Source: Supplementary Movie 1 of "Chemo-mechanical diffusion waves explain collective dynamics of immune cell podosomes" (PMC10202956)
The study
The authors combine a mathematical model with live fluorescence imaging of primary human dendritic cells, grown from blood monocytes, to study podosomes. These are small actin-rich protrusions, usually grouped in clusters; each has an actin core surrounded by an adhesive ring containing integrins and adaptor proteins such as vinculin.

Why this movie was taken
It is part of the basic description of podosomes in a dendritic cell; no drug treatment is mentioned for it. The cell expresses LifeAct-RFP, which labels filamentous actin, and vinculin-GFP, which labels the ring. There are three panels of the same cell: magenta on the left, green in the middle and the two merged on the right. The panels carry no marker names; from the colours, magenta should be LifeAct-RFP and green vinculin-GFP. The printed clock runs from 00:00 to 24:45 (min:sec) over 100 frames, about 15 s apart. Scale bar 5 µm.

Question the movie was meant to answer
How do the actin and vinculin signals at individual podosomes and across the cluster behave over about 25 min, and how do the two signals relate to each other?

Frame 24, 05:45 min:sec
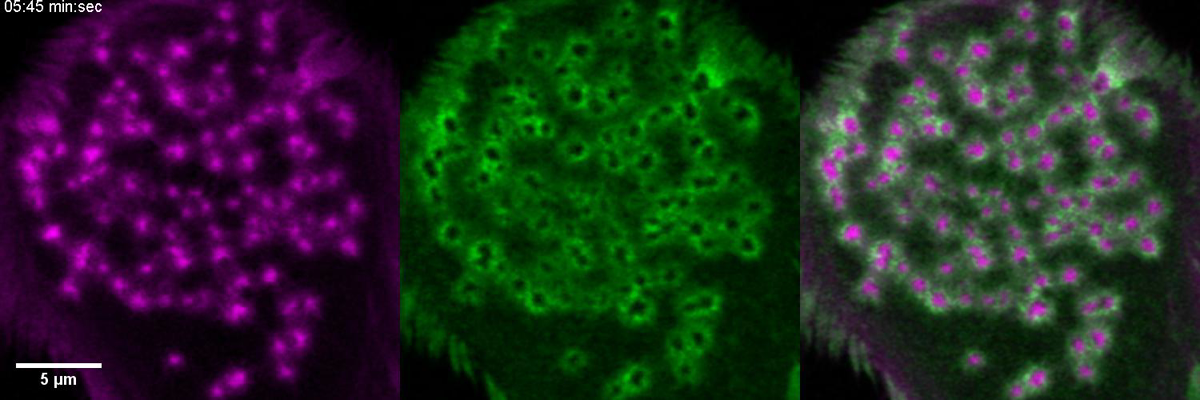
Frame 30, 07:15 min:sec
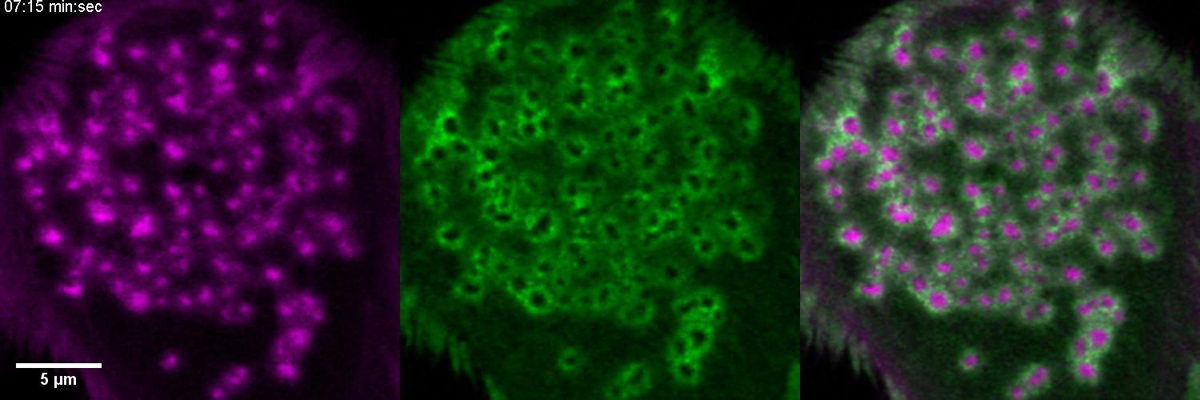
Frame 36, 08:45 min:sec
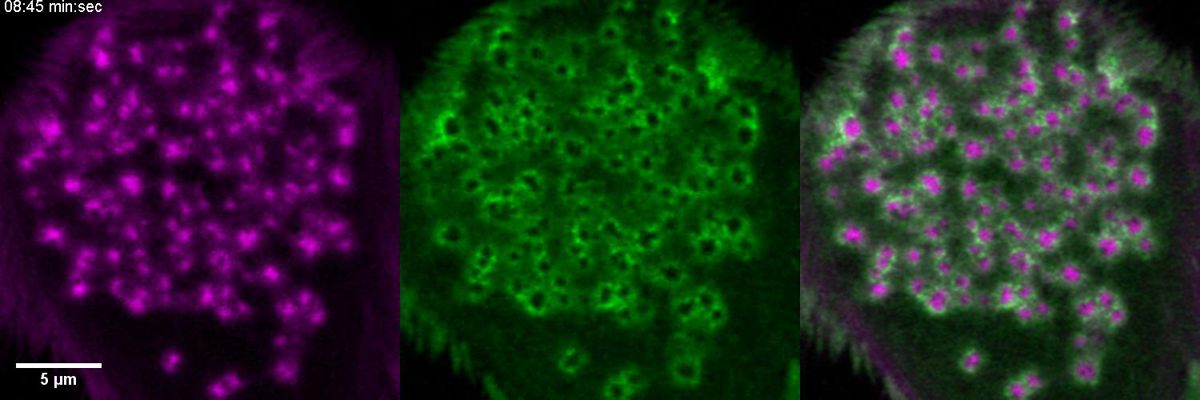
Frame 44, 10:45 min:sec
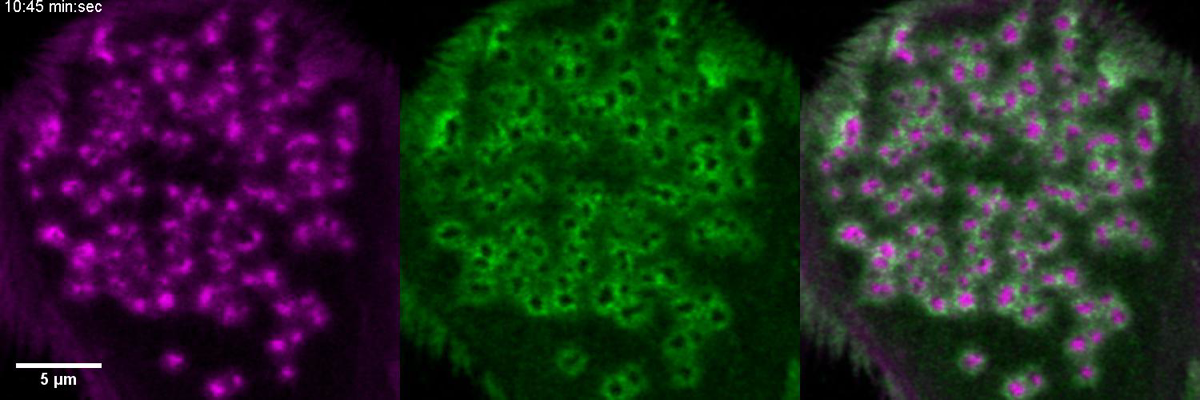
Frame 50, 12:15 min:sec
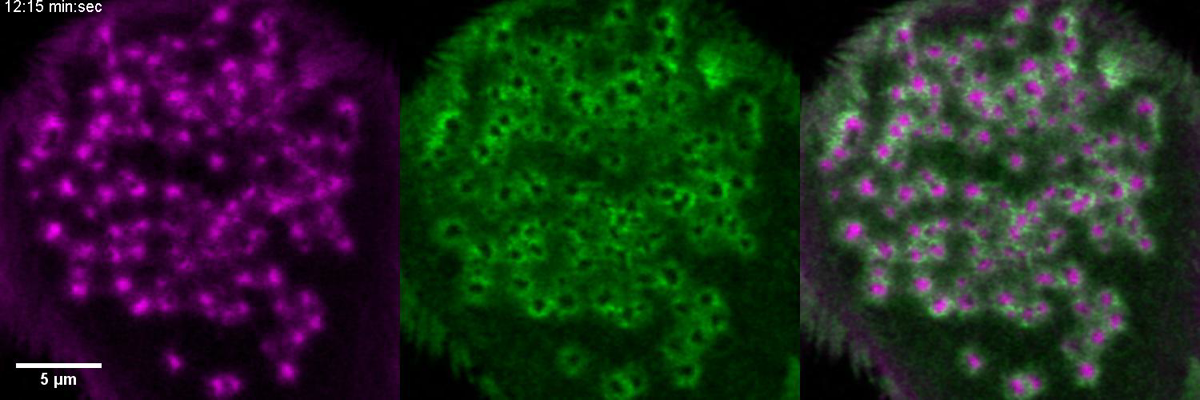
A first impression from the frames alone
Patches of podosomes switch back and forth between a few compact cores and a granular patch of many puncta. Frames show one neighbourhood condensing from diffuse LifeAct into strong cores (about frames 26-30), breaking into puncta (32-36), rebuilding (38-41), becoming a roughly micrometre-scale granular patch (43-46) and condensing again (49-50). Vinculin changes from mesh to rings and back. Podosomes are usually described as being born and dissolving one at a time. Inference: the granular patch may be a recurring dispersed state of the same actin network, so that actin is redistributed between haze and cores instead of the podosome being lost. That would make this a local two-state switch, with the haze as the reservoir.

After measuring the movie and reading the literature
Podosome cores decay broader than they grow
In this one dendritic cell, small actin columns are on average broader and more broken up while they fade than while they grow, and the patches they form do not switch between two states sharing a fixed amount of actin.

What could not be tested comes first: the movie is histogram matched, in one optical plane, from one cell. Absolute actin amounts, reuse of filaments and 3D shape are therefore out of reach.

The first reader saw neighbourhoods of podosomes alternating between compact cores and a granular patch, and proposed a switch in which actin moves between cores and haze.

The appearance is real. Strong cores at frames 36-42 give way to puncta at 43-46 and strong cores at 48-51; a large core breaks into pieces by frame 36. Vinculin rings loosen and re-form. But later cores stand mostly beside the old sites.

The switch is not supported. In the patch described, total LifeAct and haze fall in the granular phase and recover with the cores. In 22 of 22 patches bright cores, total and haze vary in the same direction, without bimodality. A simulated conserved patch would have given a strong negative relation. Blur alone also makes core and haze correlate, so this rejects strong conservation and no more.

What survives is an average direction in time. Over 445 core peaks, the zone 0.24-1.0 µm from the centre is brighter after the peak than before it, outside permuted and time-shifted nulls, with more local maxima and more hollow centres. It holds in halves of the movie and cell, in 65 isolated events and in followed cores. A second cell, under overlaid arrows, shows it weakly (1216 events).

Several measurements limit it. The fraction of events showing it was not counted, and event-to-event scatter is about twice the mean effect. Cores are also broad long before the peak, and rise and fall times are almost equal. Defining peaks by raw brightness removes most of the inner asymmetry and the lag. An apparent transfer of actin outward did not exceed the nulls.

My reading, inferred, is ordinary synchronous oscillation in which a decaying core broadens and splits; neighbours decaying together make the granular patch. Focus change is not excluded.

The source names splitting and merging and treats it as noise; Fig. 2A shows break-up without comment. Fig. 5 and Supplementary Figs 7-10 were not viewed. The nearest paper opened, PMC5062568, reports correlated neighbours, waves and splitting. Only the average difference between growth and decay is left as possibly new. Raw 3D super-resolution data would decide whether the late phase is fragments or surrounding filaments.

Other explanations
1. Conserved two-state switch with haze as reservoir, about 4%. For: in the 60 s after a peak the core loses 3693 units while the outer zone (0.47-1.3 µm) changes +1784, ratio -0.48, and haze lags bright cores by 1-2 frames. Against: +1784 is within the nulls (z 1.9 and 1.3) and is gone by 90 s; during growth the outer zone rises with the core (+5735, z 8.3 and 5.8) instead of draining; totals fall in the granular state; no general bimodality. Photoconversion or unmatched data would be needed and were not available.
2. Focus or height change, about 10% as main cause; not directly testable in one slice. Against: blur alone should not raise local maxima or hollow the centre, and it would have to act mainly on decay.
3. Noise or histogram matching, about 1%. Against: puncta persist over frames and meet vinculin gaps.
4. Wandering cores or neighbours lighting later, a contributor to the averages. Against as sole cause: followed cores +6.1, +6.6 (but their centre is also +4.3) and 65 isolated events +8.1, +9.4. For: splitting is visible, and peaks at 0.3-0.6 µm are in excess later.

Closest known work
PMC5062568 (passages opened), nearest: dendritic cells, LifeAct and vinculin every 15 s; neighbouring podosomes fluctuate together, waves travel, splitting and merging of cores is listed, components are redistributed. Left as new: only the event-averaged growth/decay difference in shape.
PMC10202956 (source, passages and figures opened): same cell, same oscillation, splitting/merging stated; no such comparison in the parts read.
PMC5765046 (abstract only): fission of whole podosome rosettes in Src-transformed fibroblasts; larger structure, other cells.
PMC3206032 (abstract only): adhesive ventral actin waves; related ordering, not podosomes.
PMC1779809, PMC3457939 (abstract openings only): osteoclast podosome arrays.

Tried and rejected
Conservation at 2, 2.9 and 4 µm: not seen; a synthetic conserved case would have been detected. Bimodality: absent in all but about 2 of 75 patches. Count/brightness trade-off: none. Transfer from core to outer zone: suggestive in a check, within the nulls in a check, dropped. Lag of 30-45 s as a robust number: falls to 0-1 frame with raw-brightness peaks; in the second half of the movie the 1.0-1.65 µm zones peak at -150 s, so the far-zone delay is not robust either. New cores seeded 0.6-1.2 µm away: no excess. Early gaps in the event-pair table partly reflect the detector's own window.

